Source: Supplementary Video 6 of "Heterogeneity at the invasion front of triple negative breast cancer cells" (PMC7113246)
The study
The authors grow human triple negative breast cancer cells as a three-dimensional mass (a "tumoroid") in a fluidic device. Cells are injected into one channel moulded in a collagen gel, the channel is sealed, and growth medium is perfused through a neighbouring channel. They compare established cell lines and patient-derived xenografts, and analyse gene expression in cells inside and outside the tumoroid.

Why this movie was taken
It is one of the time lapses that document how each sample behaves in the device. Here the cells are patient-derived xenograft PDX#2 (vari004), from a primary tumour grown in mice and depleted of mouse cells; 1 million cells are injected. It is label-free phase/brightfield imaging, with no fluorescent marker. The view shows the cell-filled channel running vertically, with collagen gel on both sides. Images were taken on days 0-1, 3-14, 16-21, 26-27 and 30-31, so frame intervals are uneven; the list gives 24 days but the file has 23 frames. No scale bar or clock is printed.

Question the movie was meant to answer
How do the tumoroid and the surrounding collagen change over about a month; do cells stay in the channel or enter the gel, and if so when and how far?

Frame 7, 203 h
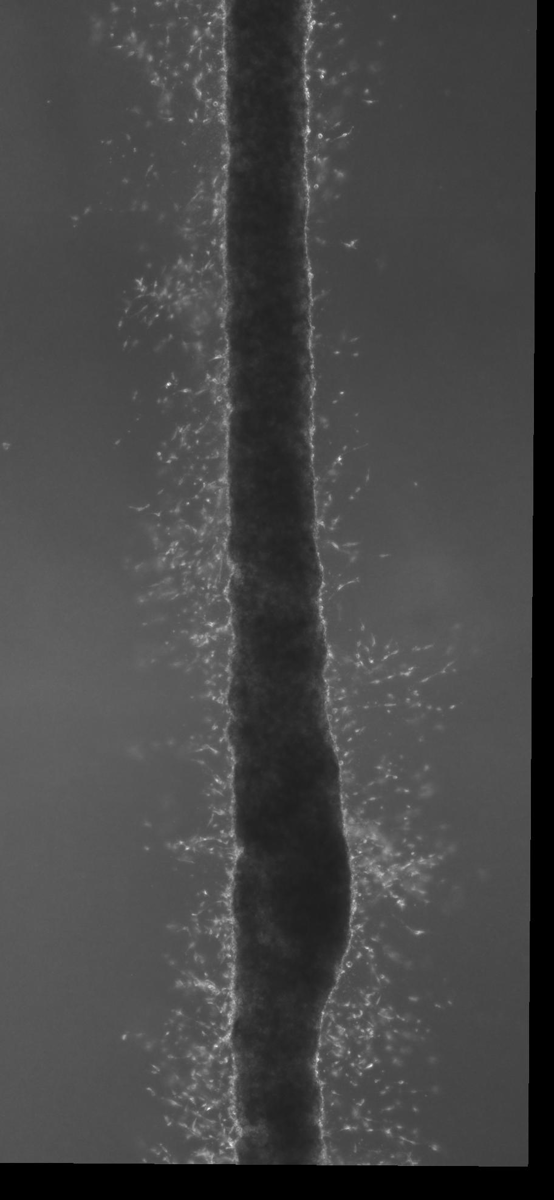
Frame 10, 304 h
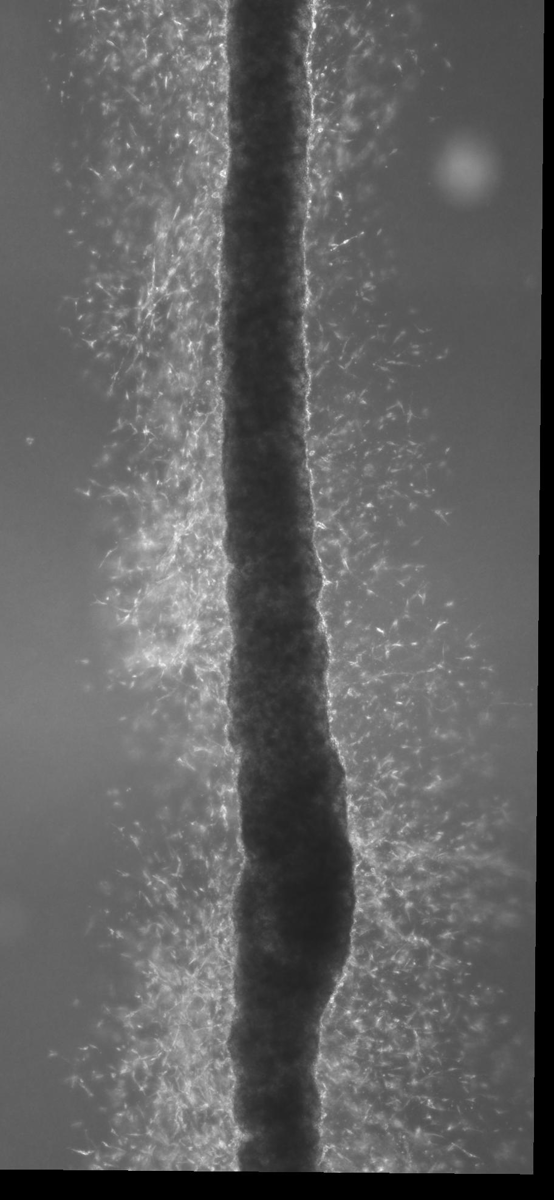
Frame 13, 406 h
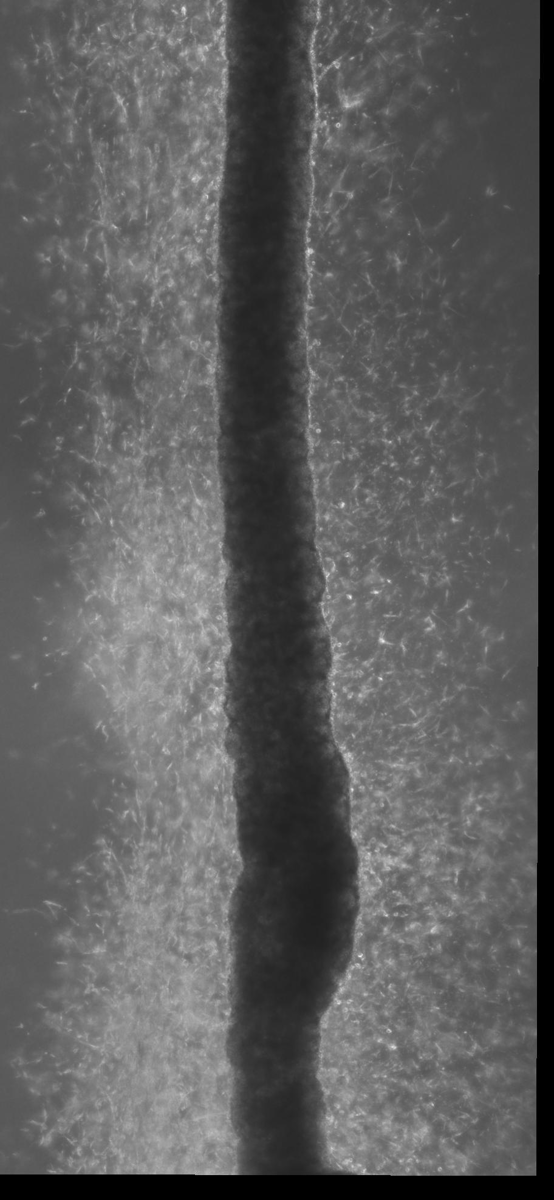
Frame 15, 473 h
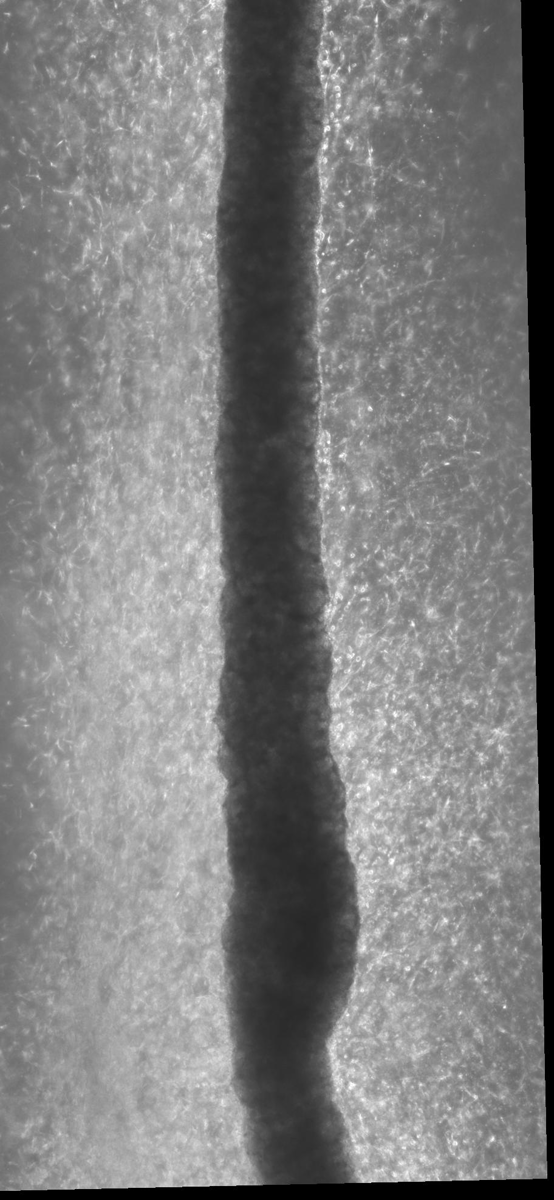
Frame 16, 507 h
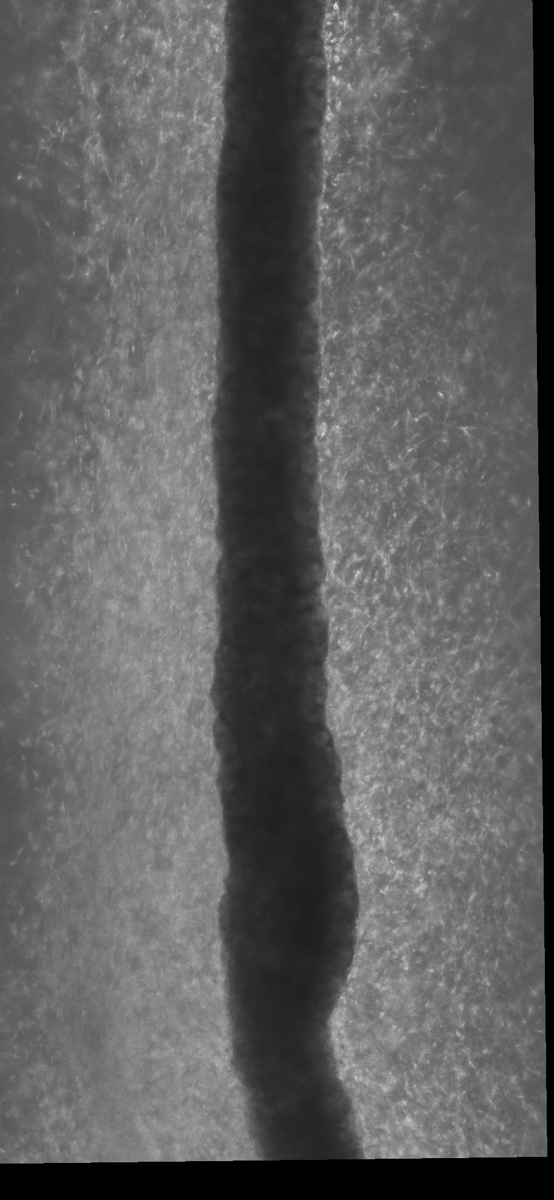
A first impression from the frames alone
Invaders switch from pointing outward to lying parallel to the mass, one side before the other. Seen: early spindles are separate and many point away from the wall. Behind the front on the crowded side, cells and streaks increasingly run along the channel from about 304-372 h. The other side follows around 440-541 h, after it too becomes dense. Known: collagen perpendicular to a tumour edge favours exit, while parallel collagen is associated with containment. The order here, outward then parallel, is the reverse of the progression usually described. Inference: local density, through contact alignment of elongated cells or traction on collagen, may set the turn. On the crowded side it precedes most of the widening, so expansion cannot be the only cause. The invaders may build a circumferential, stroma-like layer around their own source.

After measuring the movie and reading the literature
Invading tumour cells turn along their source channel
In one culture of one patient's breast tumour, the collagen filled by invading cells ends up with cells lying along the tumour mass on both sides, after a clear outward-pointing start on one side and a weak one on the other, and the crowded side turns about five imaging sessions earlier.

What cannot be said comes first. This is one device, 0 of 4 other movies repeat it, and the cause is untested: collagen, gel motion and contractility were not recorded.

What is seen is real. Cells of this patient-derived tumour enter the gel and the zone they fill later lies along the channel. On the right the reversal is clear: about 1 of 13 tiles is parallel at frame 7, about 42 of 47 at frame 18. On the left the outward start is weak (about 11 of 21 tiles already positive at frame 7), yet 48 of 48 are parallel by frame 13. The left turns first, at frame 11 against 16 overall, and in 22 of 24 row blocks. Segmented objects agree. On the left the order spreads outward from the wall; the outer right stays near zero at frames 18-19.

I found no artefact that makes it. Empty collagen reads near zero, random simulated rods with steep fronts read near zero, transposition flips the sign and blur only weakens it.

The first reader proposed local crowding. At equal in-plane density the sides still differ: +0.18 left against -0.01 to -0.04 right at frames 11-14. Age since arrival does not unify them. Counts in one plane may miss depth, so crowding can contribute but is not shown to suffice. The reader was right that widening cannot explain the left: the mass falls from 113 to 60 px and is 62 px when the left is already turned. The right turns during widening, so compression may act there.

The view is a longitudinal plane, so 'parallel' means along the channel. A layer wrapped around the mass is not shown.

My leading explanation, at about 35%, is traction in a gel held at its ends. Channel ends are fixed in this device family, and cells in collagen held on two sides align with the held axis through myosin. Against it, shrinkage ends before most of the turn, a gel fixed on all sides gave random cells in that study, and PDX#1 in the same device does not turn.

The source paper measures distance and gene expression, and I found no mention of orientation. Limited searches returned no report of this order in time, though one model's section on transitions was not read. Next: replicate PDX#2 devices with fibre imaging, myosin inhibition and the medium channel on the other side.

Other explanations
1. Crowding with contact alignment (first reader), about 15% as a sufficient cause. For: C rises with occupation on each side; univariate r = 0.22. Against: at 9-12 peaks per tile left v right is +0.18±0.03 v -0.01±0.03 (fr 11-12) and +0.18±0.02 v -0.04±0.02 (fr 13-14); the left is higher in every matched bin tested; regression weight of density 0.00; PDX#1 dense zone about 0. Caveat: in-plane counts saturate and miss cells out of focus, so true 3D crowding on the left could be higher. Density is not sufficient; a contributory role is not excluded.
2. Compression by the widening mass, about 20%. For: right turn (fr 15-18) coincides with widening from 78 to 97 px. Against: left is at plateau by fr 12 with only 2 px widening from the minimum.
3. Fixed age after arrival, about 5%. Left reaches 0.18 three frames after arrival, right about 11 frames.
4. Flow or nutrient gradient from the medium channel, about 15%. Fits the side asymmetry; channel side and flow not recorded.
5. Fibres pre-aligned by moulding, about 5%. Not resolved, so not excluded as a bias; static fibres do not explain outward cells first on the right.
6. Focus, gradient or projection artefact, about 5%. Controls against; the front, with the steepest gradient, reads C at or below 0.
Wording correction: the in-plane signal means along the channel. A circumferential layer is not shown.

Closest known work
Nearest opened: PMC8079399 (passages). Osteoblast-like cells in collagen fixed on two sides align along the fixed axis, lost with blebbistatin. Same: alignment along an axis in collagen. Differs: not tumour, no outward phase, no two-sided order.
PMC10705683 (opened, passages): model of tumour collagen patterns; growth turns fibres parallel, migration perpendicular. Differs: simulated fibres; its section on sequential transitions was not read, so the reverse order could be there.
PMC5589910 (opened, passages): same device with prostate cells; keyword search returned no orientation result.
From search abstracts only: PMC5597211 (growth remodels boundary collagen), PMC4896628 (tensile forces and invasion), PMC8887745 (radial v tangential fibres), PMC12247727 (nematic order in 3D glioma).
Left as new: the measured time course on two sides of one tumour source, and that in-plane density does not align the two.

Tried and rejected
In-plane density as a sufficient trigger: rejected. Fixed age after arrival: rejected. Widening as sole cause: rejected for the left. Gradient, blur and axis artefacts: not supported. 'Circumferential layer': not supported by an in-plane signal. A strong outward start on the left: not supported. A general behaviour: 0 of 4. SUM149 wall trace failed in frames 12 and 14; those were not weighed.

